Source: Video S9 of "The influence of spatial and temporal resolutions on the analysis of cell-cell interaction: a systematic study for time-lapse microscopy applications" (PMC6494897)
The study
The authors use simulated videos and real microfluidic co-cultures to study how pixel size and frame rate affect automatic cell tracking and the measures of cell motility and cell-cell interaction derived from it.

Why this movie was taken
It is one of six regions of interest (Videos S6-S11) from the control case of the real organ-on-chip experiment. Unlabelled human BT474 breast cancer cells (HER2+) and immune cells (PBMCs from healthy donors) are embedded together, at 1:10, in a 3D collagen I gel in a microfluidic chamber. Single panel, transmitted light, no fluorescent marker. The crop is centred on one target cancer cell. Images were taken every 20 s for 3 h at 0.454 µm per pixel, so the field is about 137 µm wide if not rescaled. The file has 541 frames. No clock or scale bar is printed.

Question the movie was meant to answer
How do immune cells move around the central target cell, and do they stay near it, and for how long?

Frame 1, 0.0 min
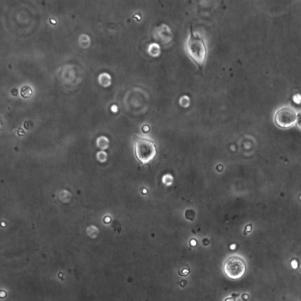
BT474 cancer cells and blood mononuclear cells share a collagen I gel, a simple model of immune cells meeting a HER2+ tumour in matrix. PBMCs are mainly lymphocytes, with some NK cells and monocytes. In collagen, such cells typically crawl amoeboidly, pushing an actin-rich front through pores and contracting the rear, whereas carcinoma cells move much more slowly. NK and T cells scan targets by touch, and a lasting stop can mark adhesion, activation or killing. This control asks how much approach and dwelling occurs at baseline.

At the start, the likely target, near the centre, is a compact cell tapering at one end, with a smooth, intact border and no blebs. A small round cell, probably a PBMC, sits just beyond its blunt end; a single projection cannot prove contact. Above, another large cell has a spindle shape with thin processes at both poles, suggesting that it grips collagen fibres. Other large cells remain round. Most small cells are round and scattered, as expected for resting or recently embedded lymphocytes, though size alone cannot separate them from debris or dying cells. Blurred, ringed cells lie at other depths, so neighbours in this view may be separated vertically.

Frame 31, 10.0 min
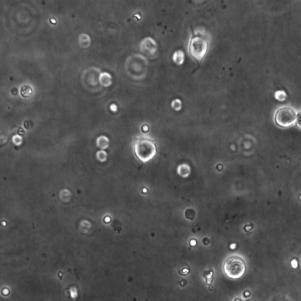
A subset of the PBMCs is actively migrating, while their neighbours in the same gel stay put. The PBMC heading for the spindle-shaped cell covers about 12 µm if the stated field width holds. It elongates and briefly pinches into two lobes at about 8 min, probably squeezing its nucleus through a collagen pore. Another skirts the target rather than leaving it: it shifts about 8 µm, mostly sideways, and ends only about 3 µm farther off, elongating midway and rounding up again, so the first note's link between roundness and rest was too simple. The blurred, ringed cells above the target also travel, so several are probably PBMCs migrating at other depths.

No migrating PBMC stops at the target. The small round body beside it stays fixed, but so do similar bodies far from any cancer cell, so it may be debris or a dead cell rather than an engaged lymphocyte. The target holds its place with an unblebbed border. The spindle-shaped cell becomes more compact, perhaps through cortical contraction, before the PBMC clearly touches it.

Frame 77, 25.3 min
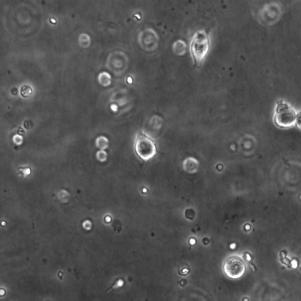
The PBMCs now divide between staying at cancer cells and moving on, and the target's first neighbour leaves. I took that small round body for possible debris, but it is almost certainly a live cell. It stays at the target until 20.3 min, deforms, and by 21.7 min has come off as an irregular, polarised cell; at 22.7 min it trails a thin strand toward the target that is probably a stretched uropod or retraction fibre. By 25.3 min it has travelled about 23 µm, near 4–5 µm/min, typical of amoeboid lymphocytes. The target survives this visit of at least 20 min unblebbed, so the dwelling was not visibly lethal. The end it leaves, broad at first, narrows into an off-centre taper.

A second PBMC, stationary until about 18 min, moves off, turns and reaches the target's side, though its blur suggests another depth. Elsewhere, one PBMC settles against the spindle-shaped cell from about 15 min, another crawls around a round cancer cell's edge, and a third appears to flatten onto the cancer cell near the field edge, perhaps through integrin-mediated adhesion. None of these cancer cells clearly dies.

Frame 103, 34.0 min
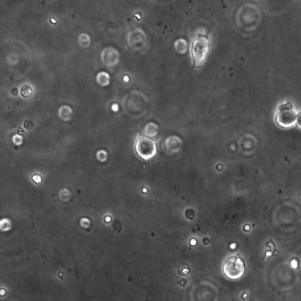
The target now shifts from losing a visitor to gaining two. The second PBMC, whose blur had suggested another depth, comes into sharper focus as it settles by 26.7 min against the tapering end that the first visitor left. It stays for at least 7 min, so real contact is now more likely, perhaps an integrin-mediated stop. The PBMC that skirted the target in the first 10 min turns back and covers about 12 µm to its flank. It stays nearly round but defocuses as it nears, so it may be passing at another depth. Its return could mean a local cue, or simply that a cell searching a small volume meets the same target again. The first visitor stays parked about 33 µm away. The target remains unblebbed.

Contact elsewhere is variable. The PBMC at the spindle-shaped cell has stayed nearly 20 min, whereas one at the round cancer cell leaves its rim by 28.3 min, returns, and overlaps it by 34 min. Its rapidly changing protrusions suggest repeated actin-driven probing; overlap cannot distinguish crawling across from entry. Another PBMC leaves a small round neighbour after 28.3 min, showing that pauses need not involve cancer cells.

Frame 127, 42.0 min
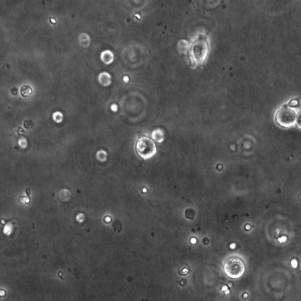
The target's two visitors converge, and one then passes out of sight within its outline. The flank PBMC reaches the target by 35.3 min, weakening my suggestion that it was merely passing at another depth; by 36.7 min the pair merges into one irregular shape. At 37.3 min a rounded body lies inside the target's outline while one PBMC remains beside it. A bright lobe then pokes out of the target's far border at 38.3–39 min and draws back, leaving a bright body just inside that border. The hidden body is therefore most likely the other PBMC, which crosses the target within about 2 min and stops; crawling over or under is simpler than entry, which cannot be excluded. The target stays unblebbed.

At the round cancer cell, the overlapping PBMC crosses the outline, emerges at the opposite rim by 38 min and then leaves. This favours surface crawling over lasting entry, with adhesion weak enough to release. By contrast, the PBMC at the spindle-shaped cell has stayed about 27 min. A bright body slides down that cell's border from 39.3 min, either a second PBMC crawling over it or membrane ruffling.

Away from cancer cells, a polarised PBMC crawls about 11 µm, repeatedly reshaping its protrusions, so motility does not require a target.

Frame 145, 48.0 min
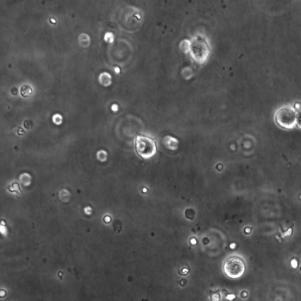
The target's distinct visitor slides along its flank and then releases, so adhesion again proves reversible. The PBMC overlaps the target's edge at 43–44 min, rounds up at the border by 46 min, is clear of it by 47 min and elongates as it moves off. Its contact lasted about 12 or 20 min, depending on which visitor it was before the two merged. The target stays unblebbed but becomes more pointed, perhaps through cortical tension or local attachment. The bright body inside its outline stays put near the far border, so the PBMC that crossed the target now seems to be dwelling above, below or within it.

The bright body that slid along the spindle-shaped cell's border proves to be a second PBMC: it becomes distinct there by 43 min, stretches at 47 min and separates. The cell's first partner stays, now about 33 min.

Away from the cancer cells, a round PBMC resumes crawling. The target's first visitor, parked about 33 µm away since 25 min, starts moving again after 47 min and covers about 6 µm, so its 20 min stop was a pause and not arrest or death.

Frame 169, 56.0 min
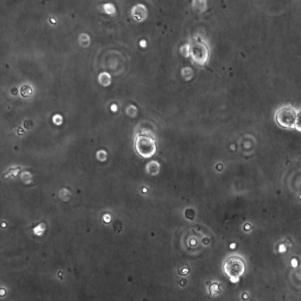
The target now releases the hidden PBMC: the bright body inside its outline was most likely that visitor. It shifts toward the target's tapering end at 53 min, emerges there as a distinct round cell at 53.3 min and moves off by 56 min, while the bright body disappears. The overlap lasted about 16 min, and crawling over or under is simpler than entry and exit. The target then looks rounder, so its point may partly have been an effect of the overlap. It remains intact and unblebbed.

The visitor that had just released turns back, travels about 14 µm around the target and pauses at or very near its blunt end from 53.3 min, so detachment need not end an encounter. A defocused cell also drifts over the tapering end, perhaps at another depth. The target's first visitor crosses a ringed cell at 48–50 min and stops again about 17 µm on, which shows how a PBMC can pass through another cell's outline at a different depth.

The spindle-shaped cell keeps its partner, now about 41 min, and another PBMC reaches the lower round cancer cell by 56 min. Elsewhere, one crawling cell overlaps a small stationary body until only one outline remains; stacking and engulfment both fit.

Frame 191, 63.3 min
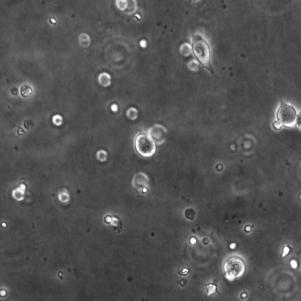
The target exchanges one short-lived partner for another, so it keeps a neighbour through turnover rather than one lasting bond. The PBMC at its blunt end stays only about 3–4 min, moves away by 58 min and then overlaps a small stationary body. The defocused cell at the tapering end, which I placed at another depth, sharpens and lies against the flank by 62–63 min, making true contact more likely. The target remains unblebbed.

The spindle-shaped cell regains its tapered processes, so its earlier compaction was reversible, probably renewed traction on collagen. It keeps its partner, now about 48 min, and the second PBMC, which had stayed close since separating at 47 min, brushes its lower end at 58 min and lies beside it again by 62 min. The lower round cancer cell's PBMC shifts over its outline without leaving. The cancer cell near the field edge turns angular by 61 min, and a small body appears at its corner by 62 min, either a PBMC or a local protrusion.

PBMCs also meet each other: one covers about 20 µm in under 4 min to overlap a stationary cell, and two others converge. Encounters therefore need no tumour-specific cue.

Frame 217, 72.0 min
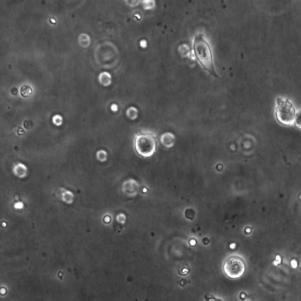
The target's latest partner also proves temporary: it slides along the flank and comes off. The PBMC sharpens at 66–68 min as it moves into the target's focal plane, supporting true contact, then shifts around the side and shows a narrow gap by 72 min, after about 9 min. The target stays unblebbed, so this looks like weak, reversible adhesion without visible killing.

The lower round cancer cell releases its PBMC by 66 min, within about 10 min of arrival, and keeps a smooth border. At the edge cancer cell, the corner body disappears and the cell lengthens with a ruffled end, probably actin-driven. The spindle-shaped cell keeps its long-term partner, now about 57 min, while its second backs off and returns; the cancer cell itself elongates further.

PBMC pairs separate too. The target's earlier visitor uncovers its stationary body intact, so that overlap was stacking or touching, not engulfment. Another PBMC extends a protrusion but barely advances, showing that polarisation need not produce migration.

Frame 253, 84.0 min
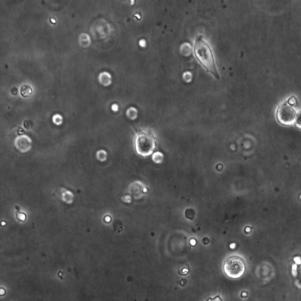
The target keeps the PBMC I thought had left: it turns back, re-engages the flank by 74 min, and is lost within the target's outline at 76–78 min. It then emerges at 80–82 min and rounds up at the blunt end by 84 min. It sharpens on the way out, so it probably climbed or dived around the target, as the earlier visitor did, rather than entering it. The target remains unblebbed.

The spindle-shaped cell keeps its long-term partner, now about 69 min, while the second PBMC slides along its side and is clearly separate by 82 min. Its partners thus differ markedly in dwell time. The edge cancer cell rounds up, while a dark, irregular body at its ruffled end becomes a small ringed body by 84 min. That ruffling, which I called actin-driven, may partly have been an overlapping PBMC, though a retracting protrusion also fits.

Away from cancer cells, one PBMC elongates, then travels about 12 µm while changing depth. Another leaves a stationary body and reaches a defocused cell.

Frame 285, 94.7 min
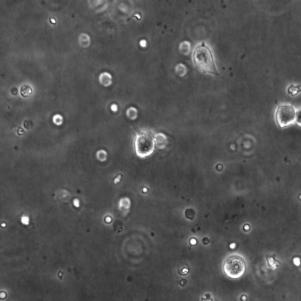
The target keeps its PBMC as a mobile partner. A narrow gap, about 1 µm, opens between them beside the blunt end at about 86–87 min; the immune cell closes it by 89–90 min and then slides roughly 8 µm up the flank by 94.7 min, blurring as it probably shifts depth. Apart from this gap, the one at 72 min and the spell of overlap, the association has lasted over 30 min, so calling it short-lived was premature. The target remains unblebbed, without visible killing.

The spindle-shaped cell pulls in its processes and broadens, mostly after 89 min, probably as cortical tension overcomes its hold on collagen. Its long-term partner, now about 79 min, stays beside it. The edge cancer cell loses its ringed body and turns angular; a ruffled cell near it from about 92 min may be that body, favouring a PBMC over a retracting protrusion.

Elsewhere, one outline separates into a bright cell and a blurred one by 94.7 min, most simply stacked PBMCs parting. A ringed, out-of-focus cell travels about 20 µm, around 2 µm/min.

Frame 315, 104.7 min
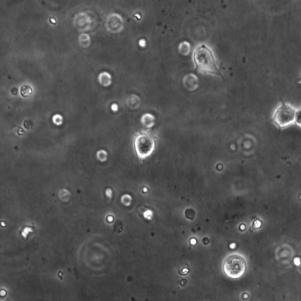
The target's mobile partner finishes circling it and begins to let go, though it stays close. The PBMC climbs the flank to the end opposite the blunt one by 99.7 min, then sharpens, rounds up and sits just beyond that end from 101.3 min. Thin contact cannot be excluded. After about 40 min of near-continuous association the target remains unblebbed, although its formerly blunt end becomes more pointed, perhaps through cortical tension.

The spindle-shaped cell keeps its long-term partner, now about 89 min, while its other PBMC stretches along its lower edge at 96–98 min, rounds up and moves off, blurring. The ruffled body near the edge cancer cell crawls out of view, strengthening its identity as a PBMC.

Elsewhere, migration is intermittent: one PBMC creeps for 5 min, apparently covers about 20 µm at some 6 µm/min, then pauses, perhaps as its route through collagen pores opens and closes. Another leaves a ringed cell, passes the lower round cancer cell without stopping and reaches a small stationary body.

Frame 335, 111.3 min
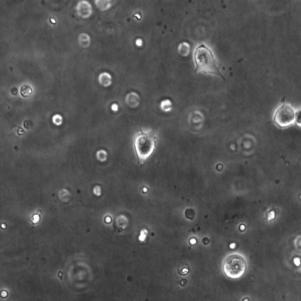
The target finally loses its most persistent partner. The PBMC creeps away from about 107 min, sharpens, and lies about 11 µm from its starting position by 111 min. This ends some 45 min of near-continuous association, so prolonged dwelling was still reversible. The target stays intact and keeps its place; fine projections on the side the PBMC left may be membrane ruffles or retraction fibres, though tiny blebs cannot be excluded.

The spindle-shaped cell also loses its second PBMC, which travels about 17 µm toward the target's level but remains defocused and off to the side. Its long-term partner stays, now about 96 min, while its tapered process lengthens slightly, suggesting renewed pulling on collagen.

Elsewhere, a crawling PBMC narrows into lobes at 108 min, trails a thin tail and then compacts, consistent with squeezing through a pore. Another blurs while crossing a small dark body, probably by changing depth. These cells take different directions, which argues against one shared chemotactic cue.

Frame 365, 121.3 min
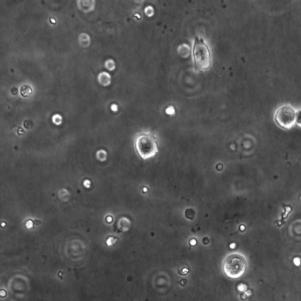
The target spends this interval without a distinct partner, while its last visitor lingers nearby: that PBMC elongates at 118–120 min, rounds up and shifts only about 3 µm. The unvisited target's pointed end broadens and turns angular, so this reshaping does not need a touching PBMC and probably reflects cortical tension or altered local attachment. It remains intact, with no clear blebs.

The spindle-shaped cell pulls in its tapered process, mostly after 119.7 min, as if a collagen anchorage had released. Its long-term partner stays, now about 106 min. The second PBMC I described as lost heads back about 19 µm to its lower end, but its heavy blur argues against contact.

Elsewhere, PBMCs turn back and squeeze. One nears a small stationary body, then reverses; another becomes beaded at 118 min while edging around a ringed cell, then compacts. A third, far from the target, remains stretched and beaded, probably from threading pores, though fragmentation cannot yet be excluded.

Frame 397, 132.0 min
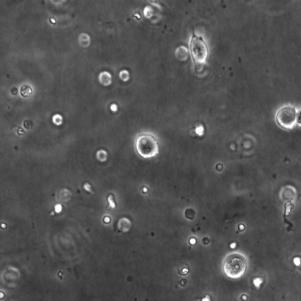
The target remains unvisited as its last partner finally migrates off: that PBMC travels about 16 µm, mostly sideways, with an irregular outline, and rounds up farther out. The target rounds and smooths its angular border without blebbing, so the earlier reshaping was reversible, probably a change in cortical tension or attachment.

The lower round cancer cell receives only a brief touch: a PBMC reaches its edge by 125 min, slides along it and is clear by about 130 min. By contrast, the spindle-shaped cell keeps its long-term partner, now about 117 min. Its second PBMC, previously too blurred for likely contact, loops around its flank and sharpens at its lower end by 132 min, making contact more plausible.

Elsewhere, one PBMC crosses a ringed cell and emerges, leaving it intact. Another nearly stalls until 126.7 min, becomes lobed, then advances about 14 µm, consistent with clearing a tight pore. The distant beaded cell keeps remodelling as one body, which weakens the fragmentation reading.

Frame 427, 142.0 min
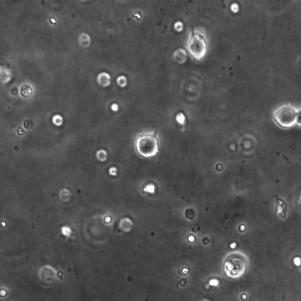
The target remains without a touching PBMC but is still remodelling: its outline turns angular again, with a fine strand at its upper border by 142 min, probably a retraction fibre or ruffle, and no clear blebs. The nearby PBMC, probably its last visitor, drifts back, then passes by at about 18 µm centre to centre. Another crawls about 14 µm toward the target and rounds up short of it.

The PBMC that left the lower round cancer cell apparently turns back, crosses its rim by 137 min and appears as a bright body inside the outline by 142 min, so my "brief touch" was premature. Crawling over or under is likeliest, but entry is not excluded.

The spindle-shaped cell broadens. Its long-term partner stays, now about 127 min, but its second PBMC leaves and blurs by 133.7 min, weakening the case for firm contact. A new PBMC stops close by.

Elsewhere, a PBMC travels about 17 µm and overlaps a small stationary body until one outline remains, probably stacking as before.

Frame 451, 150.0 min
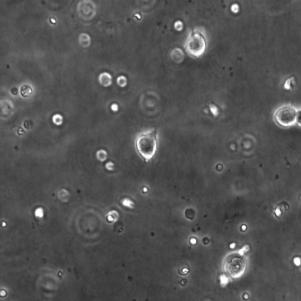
The target reshapes itself with no PBMC touching it: its lower end draws out from about 146 min into a point, while the strand at its upper border persists. This favours a process gripping collagen, with traction along the cell's axis, over the brief ruffle I suggested. It shows no blebs, and the PBMC that had approached its side travels about 15 µm away. The spindle-shaped cell's former second PBMC, seen as a ringed cell, drifts toward the target and ends above it, about 20 µm centre to centre, still defocused and so probably at another depth; one PBMC thus moves between two cancer cells without clearly engaging the second.

At the lower round cancer cell, the overlapping PBMC crosses the outline within about 3 min, emerges at the far rim and stretches there by 150 min. This supports surface crawling over entry. A second PBMC docks at the opposite rim, yet the cancer cell stays intact.

The spindle-shaped cell rounds its lower tip; its long-term partner stays alongside, now about 135 min, though a narrow gap may be opening.

The PBMC stacked on a small body below the target moves off, leaving it behind, so it was not engulfed.

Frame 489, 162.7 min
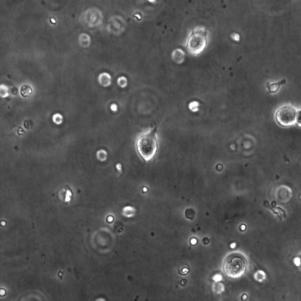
The target extends its upper strand while no PBMC touches it. The strand lengthens and stays anchored at the same corner, which supports a process gripping collagen, while the opposite point blunts slightly. The target stays in place without blebs. The ringed cell above it blurs further, confirming another depth. A PBMC to its side first drifts away, then turns back about 14 µm after 156 min, but remains well short of contact.

The lower round cancer cell loses both visitors. One crosses its outline by 156 min, emerges at the flank by 158 min and leaves; the other stretches as it detaches and meets a newly arrived cell. The cancer cell is left smooth and intact, so two simultaneous contacts produced no visible killing.

The spindle-shaped cell keeps its partner, now about 148 min. The PBMC parked nearby sets off at 159 min, passes close over the cell's upper end without stopping, and ends about 26 µm away by 162.7 min, near 7 µm/min.

PBMCs scan non-cancer cells similarly: one circles a ringed neighbour from about 154 min, trailing a tail and reshaping, and still overlaps it. Another crosses a stationary cell and emerges, leaving it intact.

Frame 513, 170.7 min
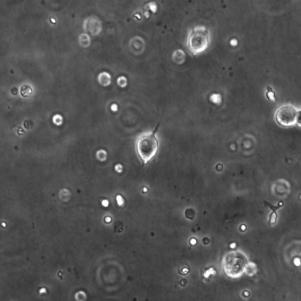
The target keeps remodelling without a touching PBMC, so partner contact is not needed for this behaviour. Its upper strand sharpens, briefly looks forked at 168 min and straightens, while a small point re-forms at the opposite end from about 166.7 min. This two-ended shape probably reflects processes gripping collagen, with tension between them. The target shows no clear blebs, and the PBMC that had turned back toward it moves about 10 µm away again.

The lower round cancer cell regains a former partner: the PBMC that left its flank by 162 min turns round and docks there again by about 169 min. The newly arrived cell nears its rim and is lost by 168 min as the outline roughens, probably crawling over or under it. The spindle-shaped cell keeps its partner, now about 156 min.

Elsewhere, the PBMC circling a ringed neighbour stretches, releases by 166.7 min, leaving it intact, and pauses beside another PBMC. The distant beaded cell becomes Y-shaped, perhaps probing two collagen pores before committing its body, which further weakens fragmentation.

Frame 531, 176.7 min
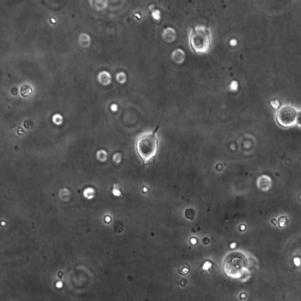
The target nears the end of the recording still without a touching PBMC: its upper strand persists while the opposite point blunts slightly, probably as tension on its collagen grips shifts. It remains unblebbed. The nearest PBMC to its side reshapes and ends beside a ringed cell, leaving a clear gap.

At the lower round cancer cell, the flank PBMC merges with the outline by 172.7 min. By 176.7 min a blurred fringe and a bright body lie at that rim, favouring spreading or crawling over the surface, though entry is not excluded. Another PBMC reaches the edge cancer cell, which stays smooth. The spindle-shaped cell keeps its partner, now about 162 min; a ringed cell overlaps that partner at 174.7 min, then moves off, so this contact outlasts jostling.

Elsewhere, two neighbouring PBMCs separate. The Y-shaped cell withdraws its branches after 174.7 min and rounds up, with a small body alongside. This coordinated retraction suggests a live, contractile cell, though shedding a fragment remains possible.

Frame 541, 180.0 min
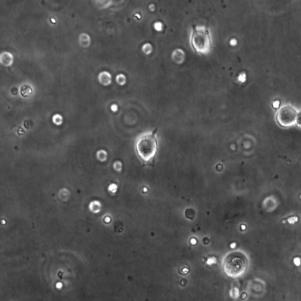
The target ends the recording alone: its upper strand shortens late in the interval while the opposite end stays blunt with a faint fringe, probably as a collagen grip slackens or retracts. It has had no clear partner since about 111 min. Across three hours its contacts ranged from a few minutes to about 45 min, all reversible, with no visible killing; sublethal signalling would go unseen.

The lower round cancer cell releases two PBMCs. Both become distinct at its rim by 177.3 min and separate from it, leaving a smooth border, so the earlier fringe and bright body were most likely these cells crawling over its surface; brief entry and exit would look the same but is less likely. The spindle-shaped cell's partner stays beside it, now about 165 min, though a narrow gap leaves lasting adhesion unproven. The PBMC at the edge cancer cell remains docked.

The formerly Y-shaped cell stretches again and advances about 4–5 µm with its small body following, favouring an attached tail over a shed fragment. Other PBMCs keep migrating in different directions.

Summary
In this collagen gel, PBMCs scan by intermittent amoeboid crawling: they polarise, narrow (probably through pores), pause and turn back, while the cancer cells reshape nearly in place. The target's first neighbour left at about 21–22 min, parked some 33 µm away for 20 min, then moved again. Two visitors converged on the target at 26–36 min; one of them had skirted it in the first 10 min and come back. One released by about 47 min. The other crossed the target's outline at about 37–39 min, stayed hidden there and emerged at 53 min. After a 3–4 min stop at 53–58 min, a PBMC arriving at about 62 min circled the target until about 107 min. The target then had no clear partner to 180 min, yet kept forming and withdrawing processes, probably gripping collagen.

The lower round cancer cell had repeated, reversible visits. One PBMC stayed beside the spindle-shaped cell from about 15 min, while a second came and went there several times between about 39 and 133 min. PBMCs also met stationary bodies and each other, and moved in various directions, so nothing here requires a tumour-specific cue. No cancer cell visibly died.

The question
PBMCs approach the target, slide along its border, apparently cross above or below it, and leave. They stay temporarily: at least 20 min for the first (0 to about 21 min), roughly 12–27 min for the next two, 3–4 min for another stop (53–58 min), and about 45 min for the last (62–107 min, with brief gaps at about 70–72 and 86–87 min). No clear partner follows from about 111 to 180 min. Leaving is not final: two visitors returned after moving off.

The movie answers the question partly. The 0, 48 and 94.7 min frames show neighbours or overlap; 142 and 180 min show the target alone. Which visitor was which after the merger at 36–37 min is uncertain, and one projection cannot prove contact. One target cannot establish typical dwell times or preference for cancer cells. For comparison, tumour-specific cytotoxic T cells in live mouse melanoma also make mostly transient, nonlethal contacts, with a median of 15 min, whose sublethal damage can add up (PMC8410835); these unlabelled PBMCs may deliver none.

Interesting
PBMCs vanish into cancer-cell outlines and re-emerge: at the target (37–53 and 75–82 min) and the lower round cell (137–150 min; a bright body is inside at 142 min). At the target, the hidden cell even pokes out of the far border at 38–39 min. This probably means crawling over the surface; transient entry is less likely. I am fairly confident of passage, less of its route. Confocal z-stacks with differently labelled membranes would decide.

The target reshapes without a touching PBMC, and its upper strand persists from 142 min. It could be a traction-bearing process or a retraction fibre. The reshaping is clear; the mechanism is uncertain. Imaging collagen and actin, with myosin inhibition and PBMC-free controls, would test it.

The spindle-shaped cell's neighbour stays about 165 min but itself shifts only about 6 µm, and a gap shows at 180 min. It could be a stable synapse, or a resting or trapped cell that happens to lie close. I lean slightly toward the latter. Labelling lineage, viability, calcium and LFA-1, then blocking LFA-1, would distinguish these.

